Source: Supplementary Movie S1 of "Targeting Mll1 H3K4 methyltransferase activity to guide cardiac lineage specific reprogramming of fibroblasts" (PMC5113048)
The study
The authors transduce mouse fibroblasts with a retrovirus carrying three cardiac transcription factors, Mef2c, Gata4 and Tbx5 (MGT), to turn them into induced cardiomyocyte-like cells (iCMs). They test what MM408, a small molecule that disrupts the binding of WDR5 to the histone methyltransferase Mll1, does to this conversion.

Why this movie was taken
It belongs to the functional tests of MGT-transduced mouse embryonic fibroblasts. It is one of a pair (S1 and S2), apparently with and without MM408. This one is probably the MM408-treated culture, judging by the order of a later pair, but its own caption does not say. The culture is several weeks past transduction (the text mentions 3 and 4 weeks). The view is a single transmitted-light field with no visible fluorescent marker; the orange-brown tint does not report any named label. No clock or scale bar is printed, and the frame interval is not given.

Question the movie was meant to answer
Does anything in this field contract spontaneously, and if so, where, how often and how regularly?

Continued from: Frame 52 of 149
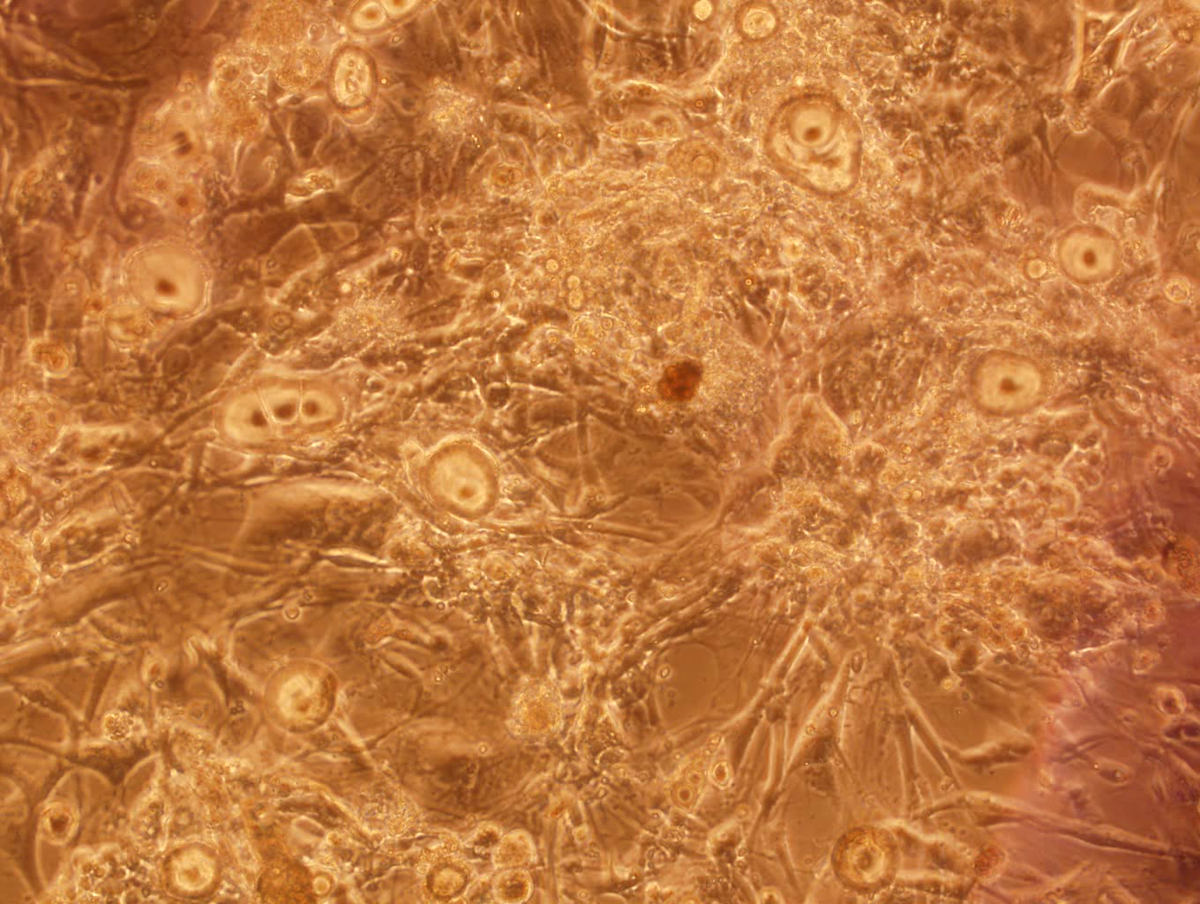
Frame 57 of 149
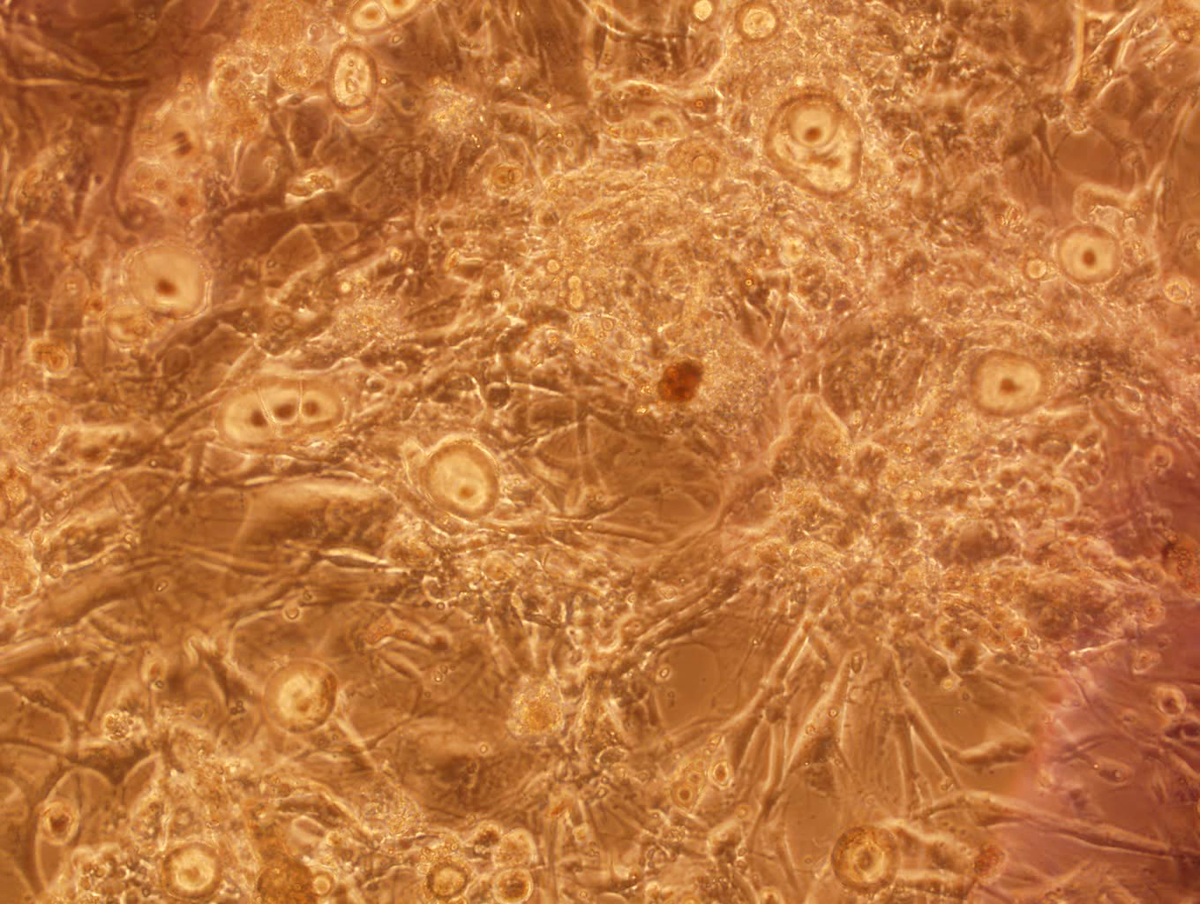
The sheet and the strand both beat within this short run. The centre of the granular sheet reverses direction on each step from frame 54 to 57, and the strand moves one way into frame 56 and back in 57. The small spot beside the oval makes its next excursion at frames 56 to 57.

The sheet and strand can therefore change direction in a single frame, about as fast as this recording can follow. A brief twitch with quick relaxation suits sarcomeres driven by pulses of calcium; actomyosin traction in fibroblasts is much slower. It also means that a view of isolated frames samples arbitrary phases of the beat, so the tissue may look unchanged although it has contracted in between. The rounded bodies and the fan still hold nearly constant positions.

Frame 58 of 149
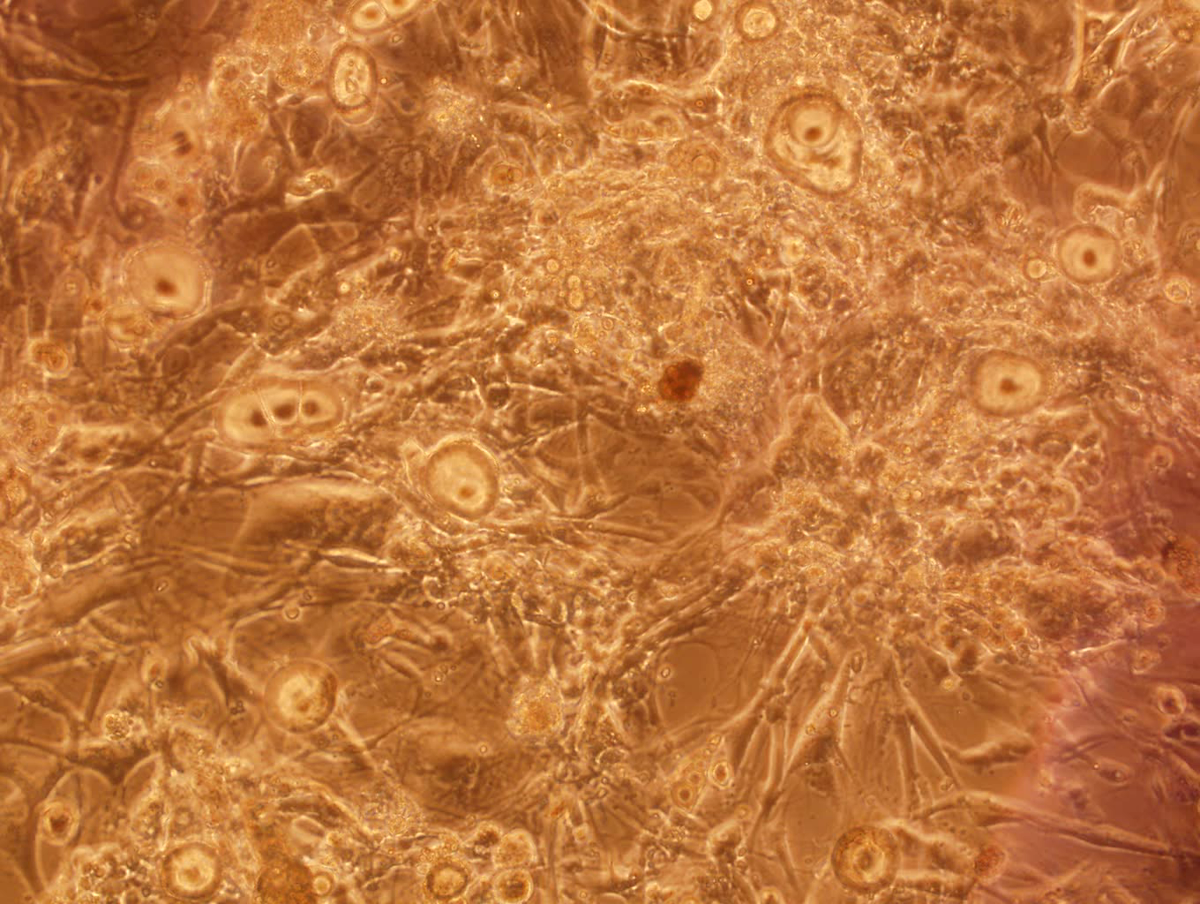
The strand moves strongly over this single step, by about 3% of a large rounded cell's diameter, and the thin central cells and pigmented clump shift the same general way by roughly half or less. The clump is thus being carried by the tissue beneath it. At the same time the small spot beside the oval returns from its latest excursion, and part of the granular sheet shifts in another direction.

The field also dims slightly here, but dimming cannot move neighbouring tissues by different amounts in different directions. The step therefore shows at least two groups in different phases: the spot relaxing, and the strand in motion. The fan's roots remain in place, so the strand's pull is not passed into those processes.

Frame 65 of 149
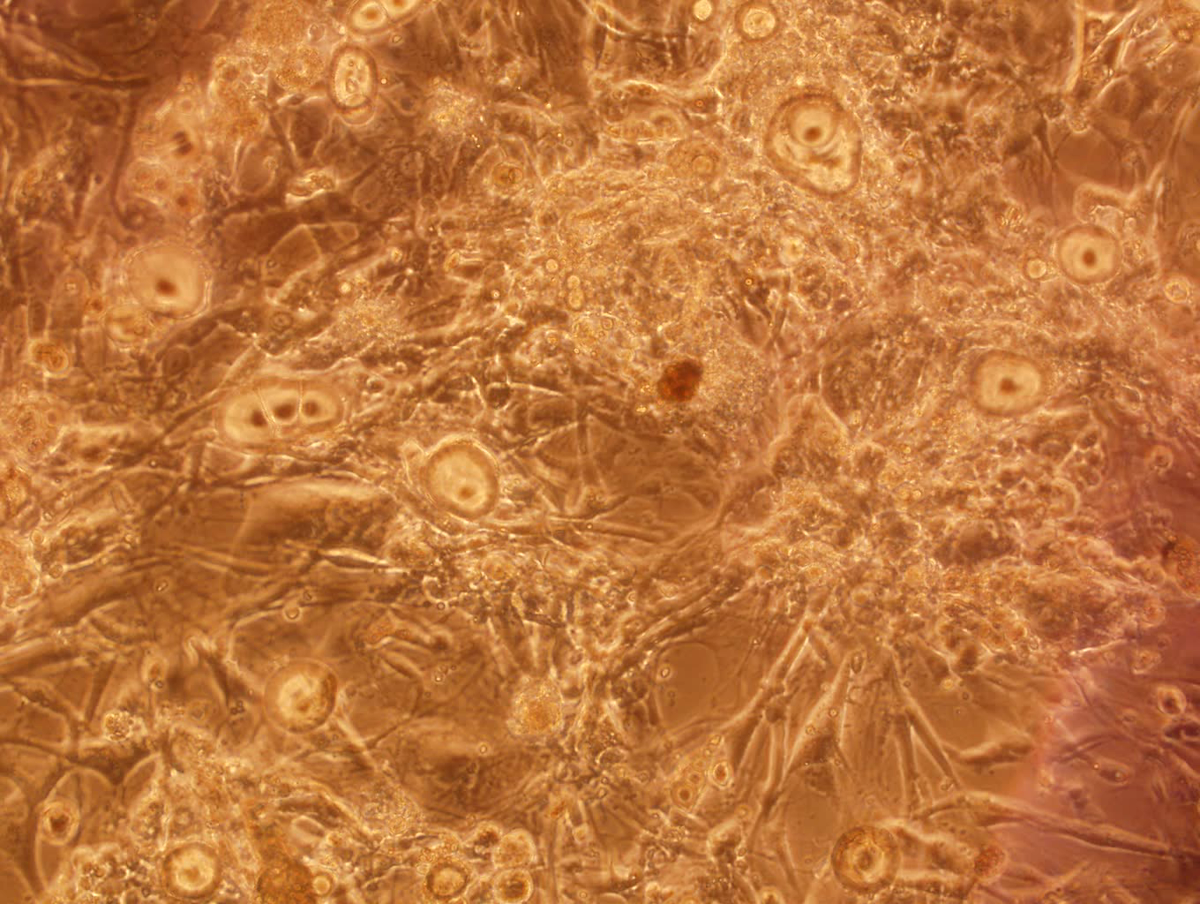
The culture beats throughout this run, and the granular patch at the fan is again not where it is strongest. The strand twitches between frames 58 and 59 and again from 63 to 65, reversing each time. The edge of the granular sheet reverses direction from frame to frame. Around frame 62 the sheet's near edge and the clump are both drawn toward the strand, while the small spot gives its next beat.

The roots of the long processes and the small dark bodies along that margin stay nearly fixed. The fan may be anchored firmly to the dish, or simply lie too far from contracting cells to be loaded. Either way, stillness in those attachments cannot be taken as stillness of the culture: the contracting cells lie mainly on the other side of the thin central area and along the strand.

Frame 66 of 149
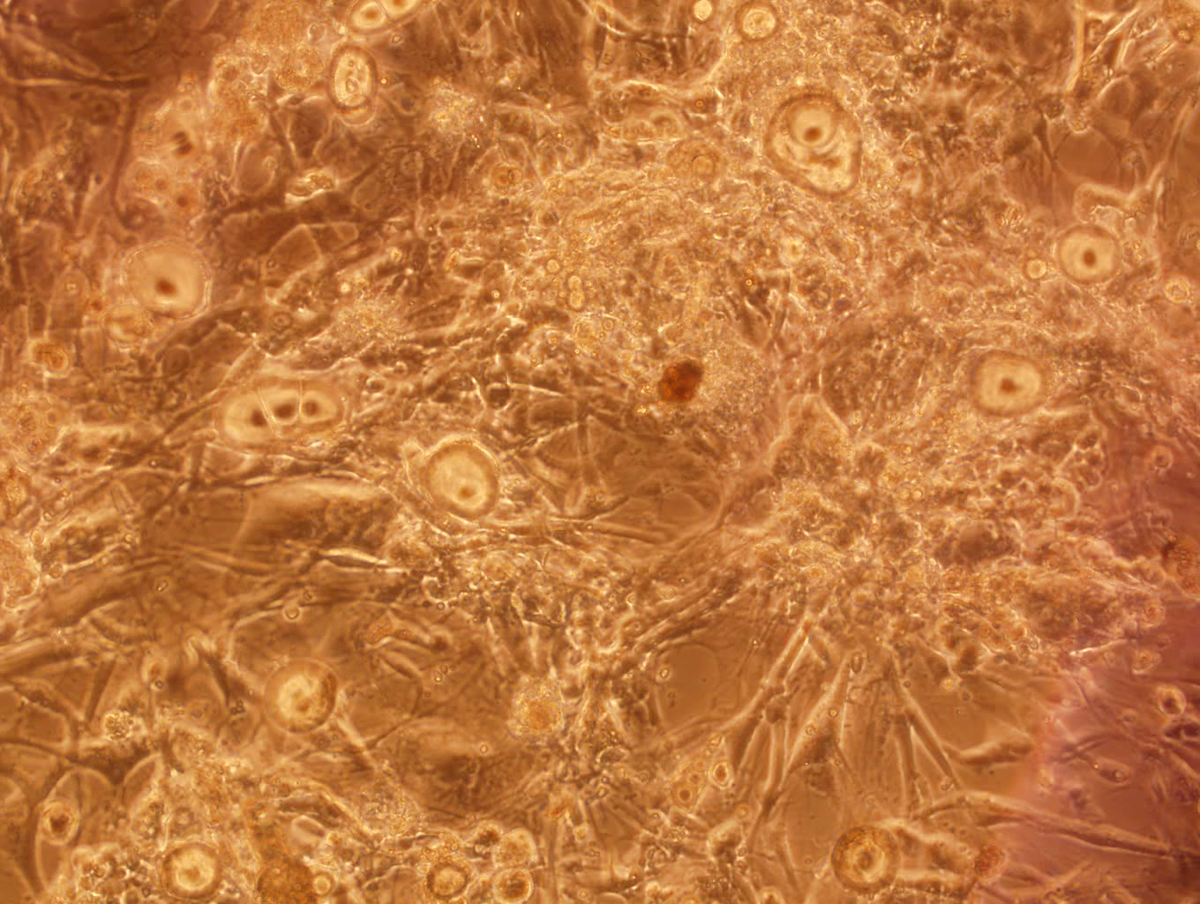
The strand pulls over this single step, moving by about 3% of a large rounded cell's diameter, and takes the thin central cells about half as far. The pigmented clump on the thin area's other side follows by about 1%. These three move in roughly the same direction, so force from the strand is being passed across the thin cells.

This thin area is therefore a mechanical bridge: its cells need not contract, only stay attached, for a beat at the strand to tug on the clump and the edge of the granular sheet. Such pulling could in principle influence neighbouring rhythms through stretch-sensitive channels, but the sheet's own movement is not tied to it, so any effect is weak. The fan of processes barely moves.

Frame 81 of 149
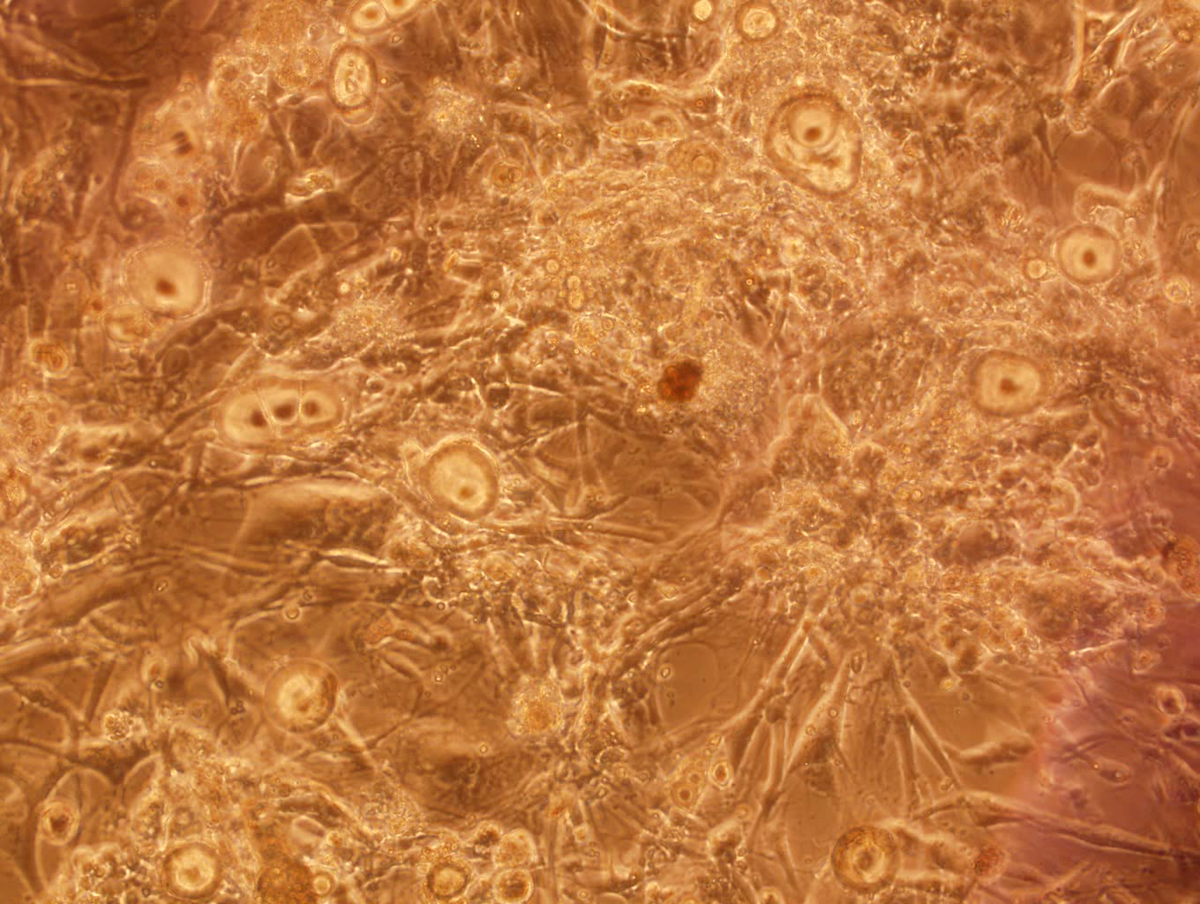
The culture reaches the midpoint still beating at three separable places. At frame 70 the strand and the granular column leading away from it, on the side opposite the thin area, move toward each other and then part again in frame 71, so cells near their meeting point are shortening. A similarly strong pull comes at frame 77, with the thin cells and clump carried along and a recoil in 78.

The small spot beside the oval beats around frames 67, 72 and 77. Its spacing has stayed near five to six frames so far, the most regular rhythm here. The strand's movement alternates much faster, on nearly every second frame. Together they fit several small groups of converted cells, each with its own trigger, embedded in tissue that mostly follows passively. The fan's process roots remain still, and the patch beside them moves much less than the strand.

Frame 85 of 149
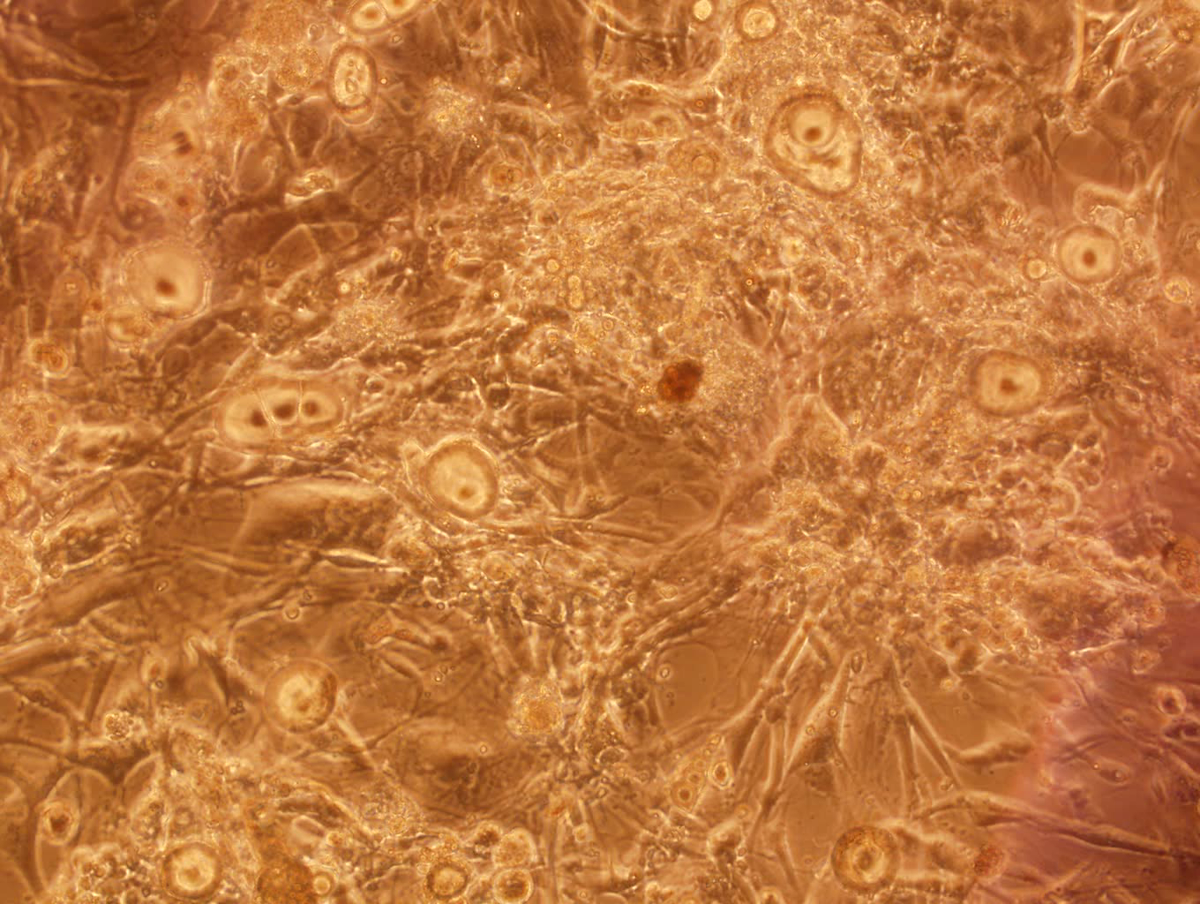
Beating continues, mostly in the granular sheet, while the strand moves less than it did at its strongest. The tapered junction between the thin cells and the granular patch also shifts early in the run, so it is being pulled and released rather than held at steady tension. The small spot beside the oval gives another beat near frame 84.

A weaker stretch at the strand could mean that fewer cells there fire together, or that successive beats fall between frames, since its rhythm is close to the fastest this recording can resolve. I favour the sampling explanation only weakly. The large rounded cell and the pigmented clump move little, which fits a smaller pull through the thin area. The fan still stays apart from the motion.

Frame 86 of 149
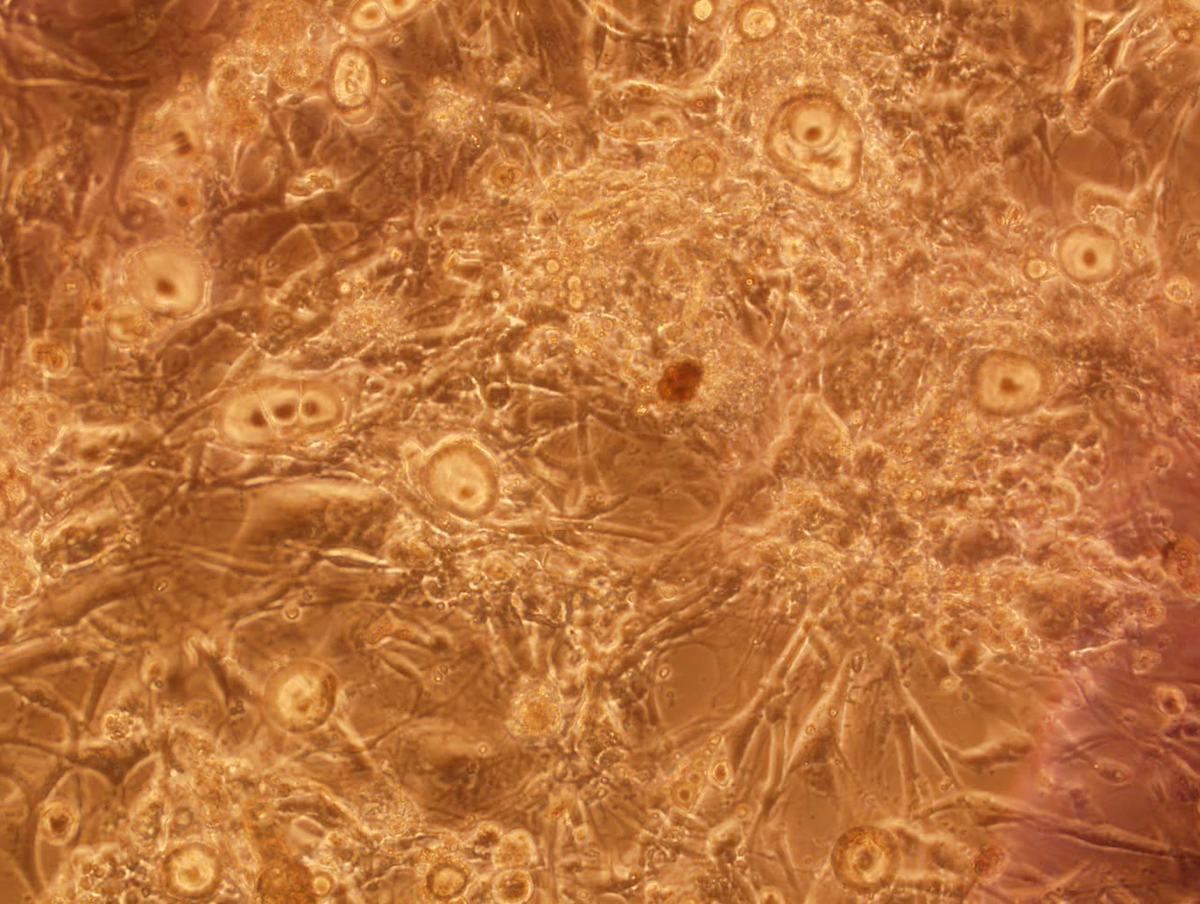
The granular sheet and the tapered junction both shift over this single step, by about 1.5% of a large rounded cell's diameter, and the strand moves slightly less. The pigmented clump and large rounded cell hardly follow. Force at this moment is therefore confined to tissue close to the contracting groups.

The field dims slightly in the same step, but the fan and the tissue far from the sheet keep their positions, so the movement is not produced by the change in light. A weak pull like this probably comes from the early or late part of a twitch. It can't be assigned to contraction or relaxation from one step alone.

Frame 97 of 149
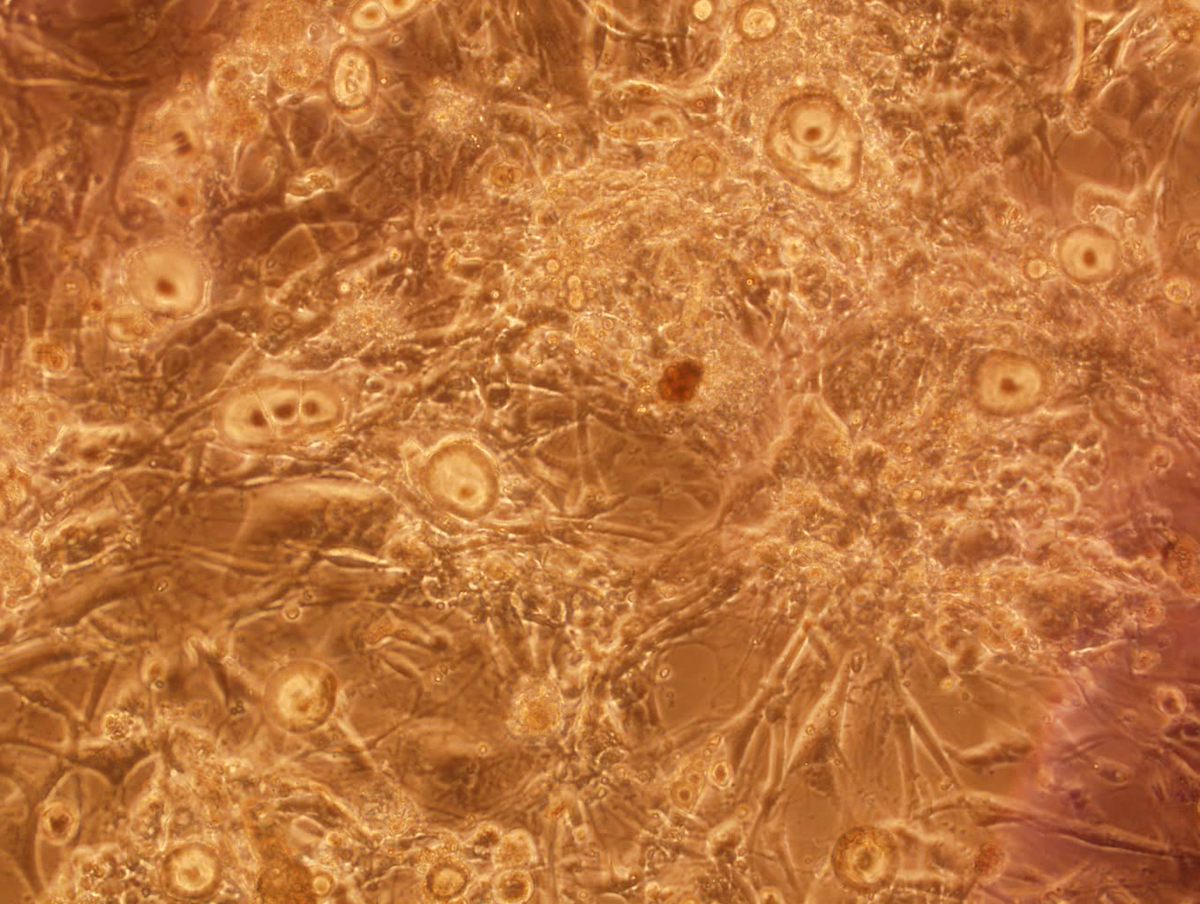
The culture keeps beating. The most orderly event is at frame 90: the small spot beside the mottled oval moves by about 2% of a large rounded cell's diameter and then returns in 91. The granular sheet and the tapered junction by the patch twitch at the same moment. The spot beats again around frame 96, so its interval is now about six frames.

Simultaneous movement at three sites could mean a shared impulse, but they separate again afterwards. Different rhythms will coincide now and then by chance, and that is the simpler reading. The patch that anchors the fan is pulled at its tapered side while its process roots stay nearly fixed. It probably contains or borders contracting cells at that side, with the rest acting as passive, load-bearing tissue.

